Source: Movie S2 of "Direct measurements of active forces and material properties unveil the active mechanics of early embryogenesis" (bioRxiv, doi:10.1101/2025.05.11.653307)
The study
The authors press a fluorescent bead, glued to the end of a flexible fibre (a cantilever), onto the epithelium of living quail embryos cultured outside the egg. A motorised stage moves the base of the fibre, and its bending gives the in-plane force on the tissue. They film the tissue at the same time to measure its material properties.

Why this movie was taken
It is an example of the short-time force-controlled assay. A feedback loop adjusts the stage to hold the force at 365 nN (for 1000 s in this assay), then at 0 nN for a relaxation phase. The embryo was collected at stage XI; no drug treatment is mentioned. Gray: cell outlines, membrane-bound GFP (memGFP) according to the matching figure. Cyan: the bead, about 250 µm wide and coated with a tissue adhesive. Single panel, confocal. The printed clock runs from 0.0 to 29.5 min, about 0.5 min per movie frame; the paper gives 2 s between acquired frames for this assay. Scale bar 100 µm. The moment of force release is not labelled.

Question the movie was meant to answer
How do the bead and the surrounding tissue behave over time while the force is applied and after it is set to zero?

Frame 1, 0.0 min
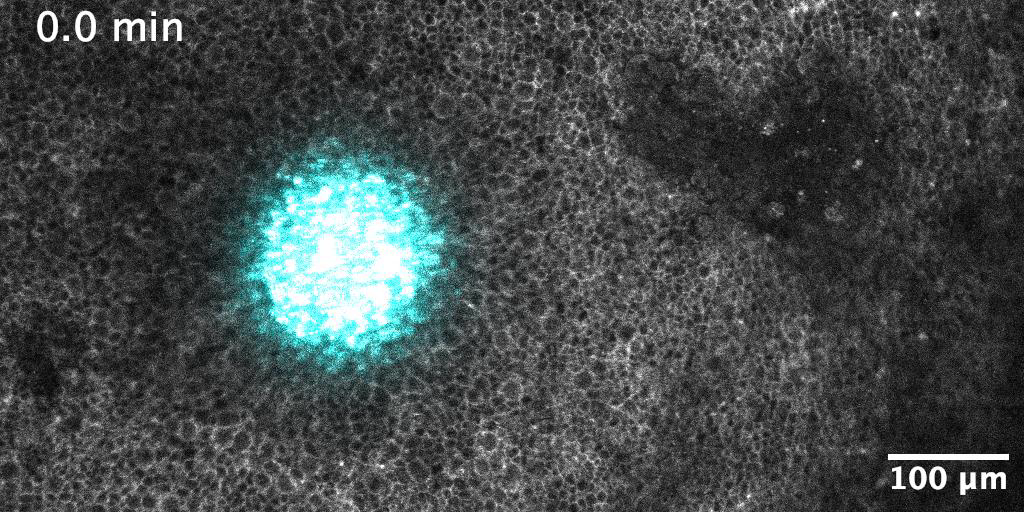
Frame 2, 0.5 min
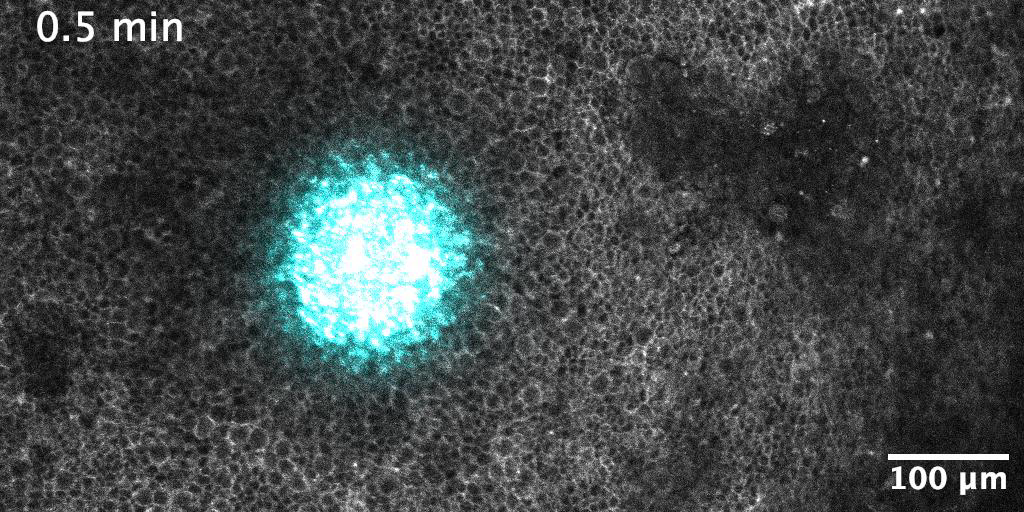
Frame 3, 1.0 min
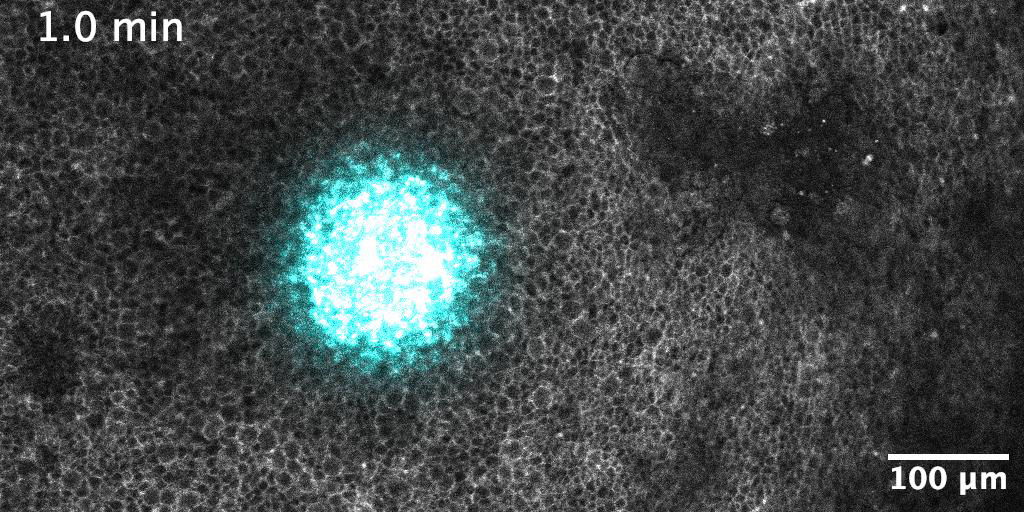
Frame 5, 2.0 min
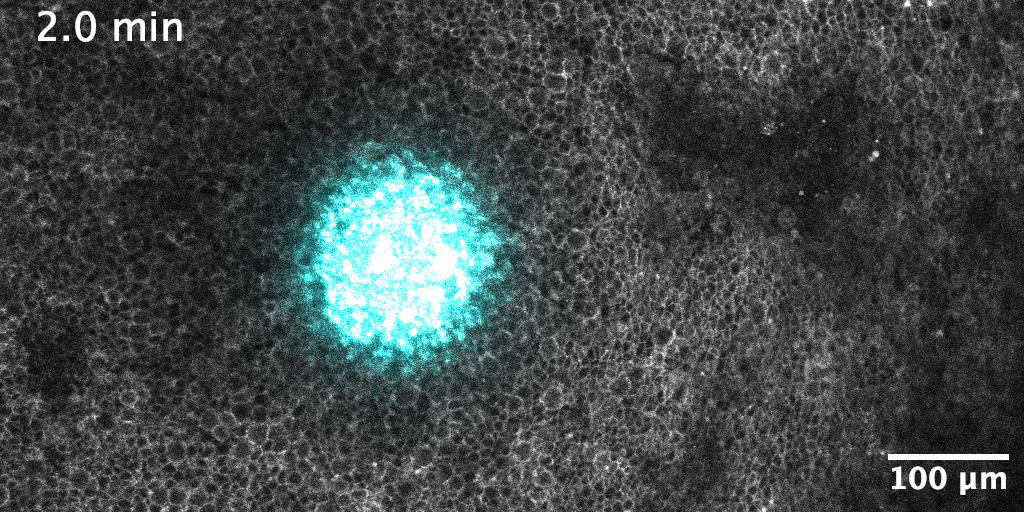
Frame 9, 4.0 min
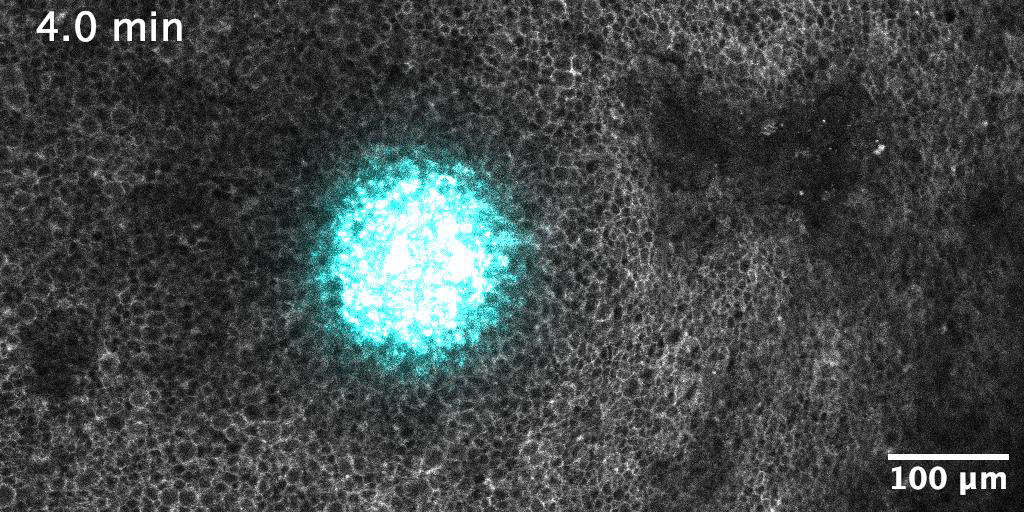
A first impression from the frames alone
Creep follows a single power law close to the square root of time, with no separate elastic step. The notes describe an elastic-like step, then slowing creep, then a debate about steady flow. The noted displacements (23, 33–34, 45, 59, 85, about 115 µm at 0.5, 1, 2, 4, 8, 16 min) instead lie close to one power law with exponent about 0.45–0.5. Each doubling of time multiplies displacement by about 1.3–1.45. A broad spectrum of actomyosin and junctional relaxation times could give this; power-law creep is established for many cells. A different inference is that an elastic or viscoelastic sheet is dragged against friction from the fluid or layer beneath, so deformation spreads diffusively. In one dimension that gives a square-root law without any special cell rheology. The two readings assign the dissipation to different places.

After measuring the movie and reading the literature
Bead creep looks square-root, but recoil disagrees
In one quail embryo, a bead pushed with a constant force moves roughly as the square root of time, but when the force stops it springs back far less than that simple law predicts, so something irreversible is added, most likely the tissue flow that the authors' own model already includes.

What is missing comes first: only one movie, one embryo and one load-release cycle has a force step, so nothing here is replicated; the 2 s data and a no-force record of this embryo are unavailable.

The first reader noticed that a bead pulled with constant force across a quail epiblast advances almost as the square root of time, and offered two causes: broad cellular relaxation times, or an elastic sheet dragged against friction.

The load-phase observation is right. From 0.5 to 16.5 min displacement rises from 23.5 to 119 um with exponent 0.46 (0.43-0.49 under timing errors). A power law beats Maxwell and single-time Jeffreys models (AICc 44, 116, 82), though a two-time model does better (37). An elastic step before 0.5 min cannot be tested here; the published trace rises steeply but continuously.

It fails on release. The pure law predicts that 42% of peak displacement remains at 29.5 min; 67% does. All 359 of 359 tracked patches keep more than their own exponent predicts, and 61% remains after subtracting far tissue. Power law plus flow fits load and release better than the pure law (rms 3.05 versus 5.56 um). Force-driven flow is my preferred cause, at 0.6, because a power law plus steady drift fits slightly better still (AICc 133.5 versus 140.3). Uniform embryo drift is insufficient, but a non-uniform one remains possible. Cell rearrangement as the mechanism is untested here.

Friction in a purely elastic sheet is not the cause: matching the bead predicts near-linear growth 500 um away (0.86-0.98), against a measured 0.56. One spatial mode holds 99.98% of load-phase variance. A power-law sheet with weak friction, however, does reproduce the load phase, including the rise of exponent with distance. It then predicts 38% residual and a rising far/near recoil ratio; the data show 67% and a falling one. Weak drag is thus a possible addition, not the explanation.

The paper largely contains the result. Its section heading announces a 'constrained power-law response'; Fig. 3e plots this trace, Fig. 3h-i shows power law plus flow fitting best, and the appendix says a pure power law allows no steady flow. Fig. S2 shows reliable tip detection without tissue. Fractional creep in epithelia (PMC7029884), friction-bearing sheets (PMC6509404) and profile rescaling (PMC10584372) are known. Interest is low: a correct load-phase description, already modelled more completely by the authors.

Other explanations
(a) Purely elastic sheet with external friction as the cause. Simulated: settings giving bead exponent 0.39-0.55 predict 0.86-0.98 at 510 um (incompressible; higher for the scalar model) and, with an anchored rim, 0.40 at the bead with 0.86 at 510 um; measured 0.557. Predicted residual 0.18-0.25, measured 0.67. Probability 0.03. (b) Power-law sheet with WEAK friction. This matches the load well: alpha 0.4 gives exponents 0.47-0.53 and far/near ratio 0.476 -> 0.564; measured 0.46-0.56 and 0.459 -> 0.578. It fails on release: residual 0.38 v 0.67, and far/near recoil should rise 0.44 -> 0.55 but falls 0.564 -> 0.475. It could add to flow; not sufficient alone. Probability as a contributor 0.12. (c) Power law plus embryo drift: statistically slightly preferred. But the fitted drift shrinks with the differential series (1.36, 0.75, 0.33 um/min), so it would have to follow the load's spatial pattern; a non-uniform endogenous flow is not excluded. Probability 0.2. (d) Discrete relaxation times: not separable from a power law at 30 s. (e) Slip, tracking or feedback artefact: adjacent tissue shows the same law, deflection is flat in Fig. 3f, no-contact tip tracks the stage within a few um in Fig. S2b. Probability 0.03. The bead recoils more than nearby tissue at release (11.8 v 5.1 um at 0.33 min), so contact compliance contributes.

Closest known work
Nearest is the source preprint (opened): same experiment, power-law transient plus flow; what is left is only the apparent load exponent, its failed recovery prediction, and the slight distance dependence. PMC7029884 (passages opened): suspended epithelial monolayers, fractional model predicts creep; in vitro, plateau instead of flow; also notes that a power law alone misses irreversible bead drift on cells. PMC6509404 (passages opened): magnetic bead in Drosophila blastoderm, 2D viscoelastic sheet WITH friction; incomplete recovery required a viscous term; hydrodynamic length 28-54 um, whereas quail tissue moves beyond 480 um. PMC10584372 (passages opened): cantilever pull in Drosophila, profile-rescaling test, friction small; cites a 2017 study of t^alpha scaling in pulled sheets that I did not open. PMC3011006 (opening of abstract only): Xenopus aspiration, simple linear model.

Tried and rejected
Uniform drift as the whole cause of the unrecovered part (0.61 remains after far-tissue subtraction). Constant drift as cause of the distance-dependent exponent (the far/bead rise is mostly in the first 2 min; inference). First patch tracking discarded: search capped at 16.5 um and locked on a dark area; redone in a check. The weak-friction runs of a check with an unanchored periodic box gave high residuals (up to 0.62) that I attribute to free translation of the box; with an anchored rim they fall to 0.36-0.44 for weak friction, although strong friction still gives up to 0.61, with far exponents above 0.9. The 2 s trace was read by eye from Fig. 3e only.

